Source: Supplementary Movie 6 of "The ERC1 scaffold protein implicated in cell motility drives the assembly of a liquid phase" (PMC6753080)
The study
The authors express tagged ERC1, a scaffold protein implicated in cell motility, in cultured cells and examine how it is distributed in the cytoplasm, and the physical properties and protein content of the places where it accumulates.

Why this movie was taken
It is a photobleaching experiment on one cytoplasmic GFP-ERC1-positive accumulation in a living COS7 cell, transfected with full-length GFP-ERC1 and plated on fibronectin. The single grey channel is GFP-ERC1 fluorescence; bright means more GFP-ERC1. A white circle marks the targeted spot. According to the methods, whole-spot bleaching used a circular region 3–6 µm across, with 10 laser iterations at 489 nm. Single panel, laser scanning confocal microscope, 63x lens, central cytoplasmic plane, 37 °C. One frame every 0.52 s for 77 s (150 frames in the file). No clock or scale bar is visible in the frames checked.

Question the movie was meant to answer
What happens to the GFP-ERC1 signal at the circled spot after it is bleached, and on what time scale?

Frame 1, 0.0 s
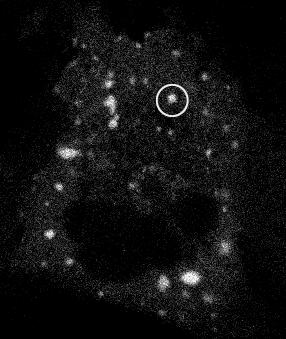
This COS7 cell is expressing full-length GFP-ERC1, which has divided between a dilute cytoplasmic pool and many dense assemblies. From other work, ERC1 is a long, largely coiled-coil scaffold that self-associates and binds partners such as liprin-α and LL5 proteins, forming plasma-membrane-associated platforms near the edge of migrating cells that influence adhesion turnover. Here the accumulations lie in a central cytoplasmic plane, and the expressed protein probably promotes them by raising the ERC1 concentration.

GFP-ERC1 fills the cytoplasm as a faint haze but is largely absent from a broad, lobed region that is probably the nucleus. The assemblies range from small, faint puncta to large, bright bodies. Some are round, while others are elongated or lie end to end, which could reflect fusion, clustering or simple contact; one frame cannot tell.

The circled assembly is compact, bright and well separated from its neighbours, so it appears not to have been bleached yet. Bleaching it whole will ask whether its ERC1 exchanges with the surrounding pool. Unbleached molecules entering from outside would restore the signal, as in a dynamic, liquid-like condensate, whereas a solid aggregate or closed compartment would stay dark. The unbleached neighbours serve as controls for focus and imaging-induced fading.

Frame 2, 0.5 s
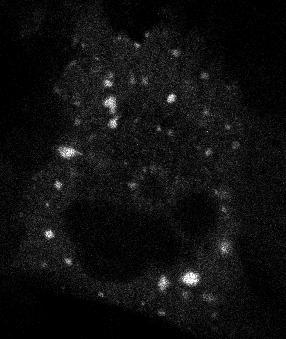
The targeted ERC1 assembly still holds its GFP-ERC1, so this is a second pre-bleach reading of the resting state. The circle is no longer drawn, but the same compact body sits in the same place and looks at least as bright as before. Half a second is too short to credit it with real ERC1 recruitment. A slight focus shift or scan noise is more likely, as several of its neighbours change a little in brightness too.

The other assemblies keep their positions and sizes, and the dilute cytoplasmic pool persists around them. A constant brightness would not mean that the molecules stay put: ERC1 could be entering and leaving at equal rates, which only bleaching can expose. The large elongated body at the cell's flank now shows a narrower, tapered end, which may hint at a deformable assembly, but a single noisy frame cannot establish that.

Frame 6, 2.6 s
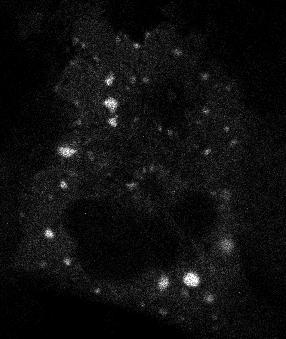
The laser has destroyed the GFP fluorescence of the targeted assembly between 2.1 and 2.6 s. The body stayed bright through 2.1 s and is now reduced to a barely visible trace, while its neighbours remain bright, so a focus shift or dissolution of the assembly is unlikely. The ERC1 scaffold is probably still there, carrying dark GFP. The cytoplasm around it has darkened too, so the dilute ERC1 nearby was also bleached, or bleached molecules spread during the laser pulses. Any recovery must therefore draw on ERC1 from farther away as well as on exchange at the assembly itself.

Elsewhere, the largest assembly beside the nuclear region has gone from oval to nearly round, and the flank body's taper has pulled in. Both fit surface tension acting on a deformable, liquid-like condensate, though rotation or slight focal movement could contribute. A small flank assembly has shifted inward, showing that these bodies are mobile.

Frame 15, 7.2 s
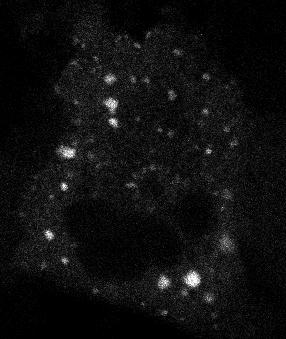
The bleached assembly is regaining fluorescent ERC1 within seconds, so its molecules exchange with the cytoplasm. From a trace at 2.6 s, the body becomes discernible by about 4 s and is a distinct spot by 5–7 s, brightening gradually in place. This fits the scaffold having survived bleaching while dark GFP-ERC1 leaves and fluorescent molecules enter and bind. No bright assembly moves into it, and the neighbours do not brighten together, so fusion or refocusing is unlikely. Spontaneous return of some GFP from a dark state could contribute a little.

The darkened cytoplasm around the spot fills in over the same seconds, as dilute ERC1 probably diffuses in from farther away. Supply through this depleted zone may therefore limit the early recovery as much as binding does. The assembly is still far dimmer than before bleaching, so neither the recovery time nor the mobile fraction can be read yet.

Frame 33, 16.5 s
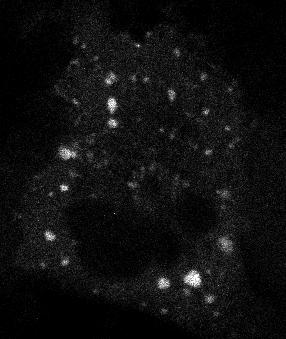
The bleached ERC1 assembly, in open cytoplasm between the nuclear region and the notched cell margin, keeps exchanging dark molecules for fluorescent ones. Its GFP-ERC1 signal climbs from about 43% of the starting level at 7.2 s to about 60% at 16.5 s, passing one half near 12 s, so the rise continues but is slowing. No neighbour merges with it, so molecules must arrive from the dilute pool. That pool has refilled to nearly 80% around the spot and stays ahead of the assembly, which suggests that slow release of bleached ERC1 from the scaffold now limits recovery alongside supply.

The refilling body lengthens over these seconds, from nearly round to about one and a half times as long as wide. It is too small to tell whether fluorescent ERC1 enters at the rim first or mixes throughout.

The largest assembly elongates at 10.3 s and then becomes broader and irregular, instead of staying round. This weakens my earlier reading of its rounding as surface-tension relaxation; its outline may reflect deformation, rotation or focal movement.

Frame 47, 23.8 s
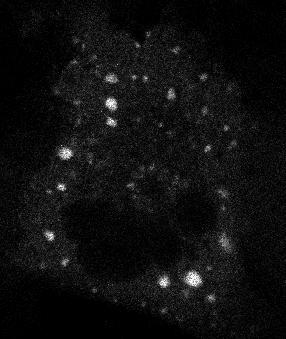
The bleached ERC1 assembly goes on exchanging its molecules, though more slowly: its GFP-ERC1 signal rises from about 60% to about 70% of the starting level over these seven seconds. The dilute pool around it gains only a few per cent, to a little over 80%, so the assembly is catching up with its surroundings. This fits bleached ERC1 leaving the scaffold gradually while fluorescent molecules take its place.

The flank assembly on the nuclear region's far side from the largest body pulls in an extension. At 15–16.5 s its inward side carries a narrow taper ending in a small lobe; the taper shortens from about 19 s, the body is oval by 20–21 s and nearly round by about 23 s. Because the extension grew from this same body only seconds earlier, retraction is a better reading than fusion of two assemblies. Surface tension in a viscous, liquid-like condensate could do this over several seconds, although a projection turning out of the focal plane would look similar. In the cluster farther toward the cell margin, an elongated assembly also rounds up, less steadily, while staying separate from its neighbour.

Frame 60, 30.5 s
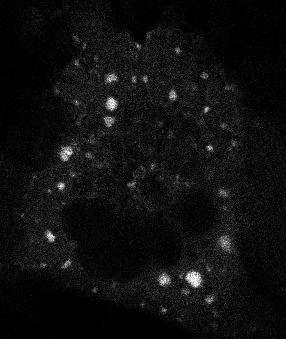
The bleached ERC1 assembly gains GFP-ERC1 more slowly still, reaching about three quarters of its starting signal by 27–30 s. The fast phase of exchange is therefore nearly over. The dilute pool around it stands at about 84%, so much of the remaining gap may reflect fluorescent ERC1 destroyed by the laser over a wide area of cytoplasm rather than molecules locked in the scaffold. The body becomes rounder as it refills.

The flank assembly does not stay round after drawing in its extension: from about 26.9 s it is irregular, with a bulge on its inward side. It may be deforming under cytoplasmic forces, or turning so that a lobe comes back into view. In the cluster toward the margin, the small assembly beside the bright round body drifts slightly and becomes more compact, without merging. These bodies therefore move and probably deform, but that alone does not establish liquidity.

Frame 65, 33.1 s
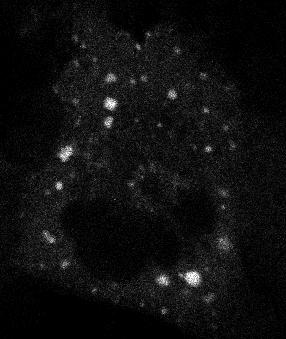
The bleached ERC1 assembly shows no clear change over these 2.6 s, holding at roughly three quarters of its starting GFP-ERC1 signal. At this stage exchange adds too little in so short a time to stand out from frame-to-frame noise. Several small assemblies toward the far cell margin fade slightly together, so slight focal drift could hide a small gain.

The unbleached ERC1 bodies keep moving and changing outline without clearly merging. A small punctum beside the largest assembly ends up close to touching it at 33.1 s, but remains distinct, so this is contact or close approach, not fusion. On the opposite side of the nuclear region, a compact assembly alternates between shorter and longer outlines and ends as a dimmer body of two lobes joined by a narrow waist. Stretching of one deformable body could produce this, as could two tethered bodies turning into view. The flank assembly that briefly looked round stays irregular.

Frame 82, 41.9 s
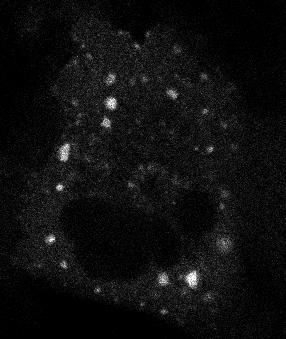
The bleached ERC1 assembly makes no net gain of GFP-ERC1, staying between about 70 and 75% of its starting signal some 39 s after bleaching. Several unbleached bodies dip a little over the same seconds, which suggests slight focal drift and could hide a small rise. The dilute pool around the assembly is also level, at about 84%, so supply and exchange are both close to steady. The body becomes elongated again and tilts, looking faintly two-lobed at 41.9 s.

On the opposite side of the nuclear region, the two-lobed ERC1 body almost pulls apart: at 33.6–34.6 s its lobes are joined by at most a faint bridge. The smaller lobe then fades to a tail and is gone by about 38 s, leaving one compact body. The lobe may have been drawn back in or have moved out of focus, so this is not a completed division. The flank assembly lengthens along the cell edge, and the largest one ends tapered, so neither relaxes to a sphere. The punctum beside the largest assembly is again separate by about 40 s, so that contact did not lead to fusion.

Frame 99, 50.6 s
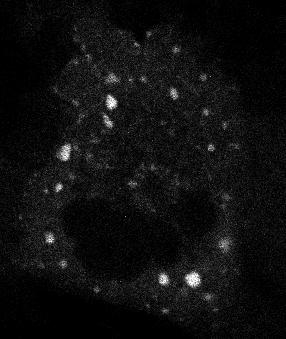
A small ERC1 punctum appears to merge with the largest assembly beside the nuclear region. The punctum sits just apart at 46–47 s and makes contact by about 47.6 s; the large body then points toward it as a taper at 48.1–49.6 s, and the outline rounds by about 51 s with no separate punctum left. This sequence, over three to four seconds, is what surface tension would do to a small liquid-like drop joining a large one. A chance protrusion while the punctum left the focal plane remains possible, because it was faint.

The bleached ERC1 assembly regains a little more GFP-ERC1, averaging nearly 80% of its starting signal, and becomes more compact after its faint two-lobed phase. Part of that rise may be focus returning, so exchange is now very slow or close to balance.

In the cluster toward the cell margin, the small assembly lengthens by about 45 s and stays elongated, about twice as long as wide. Its bright neighbour narrows at one end by 50.6 s, yet the two do not merge. Cytoplasmic forces or tumbling of non-spherical bodies could explain this.

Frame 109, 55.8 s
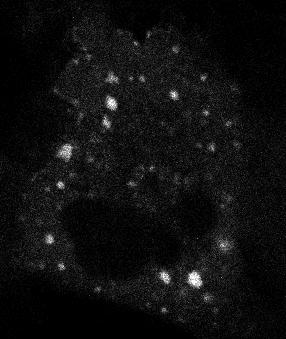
The bleached ERC1 assembly is now a compact, bright spot again, with GFP-ERC1 at about 80% of its starting signal some 53 s after bleaching. It has risen only slightly over these seconds, so replacement of bleached molecules has almost come to a balance. Its level is close to that of the surrounding dilute pool, which is itself about 15% below its starting value. Most of the missing signal can therefore be explained by a shortage of fluorescent ERC1 nearby, without a large locked fraction in the scaffold.

The unbleached ERC1 bodies keep changing outline. The bright neighbour of the largest assembly becomes oblique and elongated by about 52 s and stays that way, while the largest one lengthens slightly by 55.8 s. The flank assembly becomes broad and lobed from about 53 s. In the cluster toward the margin, the small elongated assembly does the reverse, shortening by 55.8 s. None visibly merges or splits. Such opposite changes suggest local pushing by the cytoplasm or tumbling of non-spherical bodies, rather than steady relaxation into spheres.

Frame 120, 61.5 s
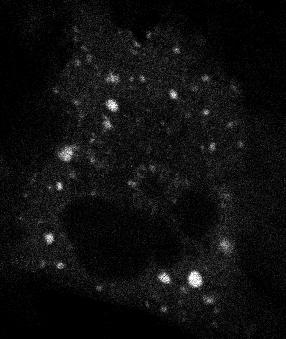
The bleached ERC1 assembly holds its regained GFP-ERC1, at about 80% of the starting signal and without a clear further rise some 59 s after bleaching. It draws into a slightly smaller body with a brighter centre while its total signal stays the same, so its material is packed into a tighter outline in this plane rather than added to. Steady brightness here does not mean that molecules have stopped moving: with little dark GFP-ERC1 left to replace, entry and exit balance unseen.

The unbleached ERC1 bodies keep fluctuating. The largest stays mildly elongated, and its neighbour keeps its oblique, elongated outline. In the cluster toward the cell margin, the bright body lengthens until about 58–59 s and then shortens by 60.5 s, without merging with the small, still elongated assembly beside it. The flank assembly draws in to a rounder core but keeps a faint inward shoulder. Surface tension could restore such shapes after cytoplasmic forces distort them, but tumbling or slight focal movement would look similar.

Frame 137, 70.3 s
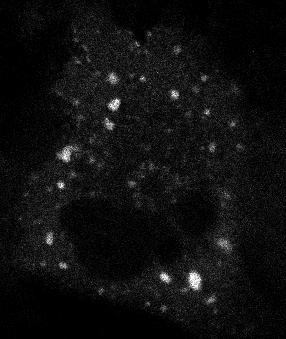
The bleached ERC1 assembly stays close to balance with its surroundings, holding about 80–84% of its starting GFP-ERC1 signal some 68 s after bleaching. Any further gain is near a tenth of a per cent per second, far below the rate in the first ten seconds. The dilute pool around it sits at about 85%, so bleached molecules still circulating in the cell probably account for most of the gap, with at most a small tightly held fraction.

On the opposite side of the nuclear region, the compact assembly lengthens into a rod by about 66–67 s and stays so. It has been long and short before, so tumbling or reversible deformation fits well. In the cluster toward the cell margin, the bright body passes from one oblique orientation through a rounder outline at about 64.6 s to the opposite tilt, as a turning elongated body would. The largest assembly lengthens again from about 67 s, and the flank assembly's inward shoulder grows, so rounding again proves temporary.

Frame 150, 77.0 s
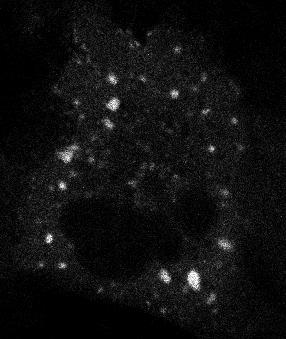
The bleached ERC1 assembly ends the movie largely refilled, about 74 s after bleaching: a compact, nearly round spot with about 83% of its starting GFP-ERC1 signal. Half of the total return came within about 6–8 s of bleaching and most of it within 30 s, so ERC1 passes readily between the assembly and the cytoplasm. The dilute pool around it also ends near 85%, and the laser removed several per cent of the cell's signal in this plane. With that loss allowed for, recovery is close to nine tenths, so any tightly held ERC1 is a minor share.

The rod on the opposite side of the nuclear region shortens again by about 73 s, favouring tumbling or reversible deformation. In the cluster toward the margin, the bright body becomes rounder from about 75 s, while the flank assembly keeps a lobed inward extension and the largest one stays elongated. Exchange, rather than these fluctuating outlines, is therefore the stronger evidence for dynamic condensates.

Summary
GFP-ERC1 divides between a dilute cytoplasmic pool and dense assemblies, and the circled assembly, in open cytoplasm between the nuclear region and the notched cell margin, exchanges molecules with that pool. It lost about 93% of its signal between 2.1 and 2.6 s, and the laser also darkened the cytoplasm around it to roughly a third. The assembly stayed within a few of its own radii of its place, no bright neighbour merged with it, and the unbleached bodies did not brighten with it. The scaffold therefore probably survived while dark molecules left and fluorescent ones bound, as expected of a dynamic condensate. Unbleached assemblies kept their brightness to within about 10–20% but repeatedly changed outline.

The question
The bleached spot regains its GFP-ERC1 signal within seconds to tens of seconds. It stood at about 43% of the starting level at 7.2 s, 60% at 16.5 s, 70% at 23.8 s and three quarters by 30 s, then crept to about 83% by 77.0 s. The half-time is about 8 s after bleaching (6–11 s depending on how it is measured). The dilute pool around it refilled faster, to nearly 80% by 16.5 s, and levelled off near 85%. The early lag of the assembly behind this pool suggests that turnover inside it, and not supply alone, sets the pace. The late match suggests that most of the lasting shortfall is fluorescent ERC1 destroyed by the laser. Allowing for the cell's overall loss, recovery is close to nine tenths.

The movie clearly answers whether the signal returns and, for this one assembly, on what time scale. GFP-ERC1 assemblies near invadosomes in another cell type recovered more slowly, with a half-time of 40 s and about 70% return (PMC5773524). One spot cannot give the spread between assemblies, and recovery supports exchange without alone proving a liquid state.

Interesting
1. A small punctum meets the largest body at about 47.6 s, the large body tapers toward it, and by about 51 s the outline is round with no punctum left. This looks like fusion (moderate confidence), although the faint punctum could have left focus. In the cluster toward the margin, two bodies also join at 2–4 s but show separate lobes again from about 8 s, so contact does not always become fusion. Fast z-stacks or differently tagged ERC1 assemblies would test both.

2. The largest body is nearly round at about 7 s and again at 51–54 s, but about 1.6 times as long as wide at 77.0 s, so it does not simply relax to a sphere. Cytoskeletal forces, tethering or tumbling could be responsible. The shape change is clear, its cause uncertain. Three-dimensional imaging with actin or microtubule depolymerisation would help.

3. Small ERC1 puncta outline a ring beside the nuclear region, with a dim centre, throughout the movie. ERC1 binds the Golgi-associated GTPase Rab6 in other work (PMC10267580), so the ring could mark Golgi membranes or a large vesicle. The ring is fairly clear, its identity a guess. Rab6, Golgi and membrane markers would test it.

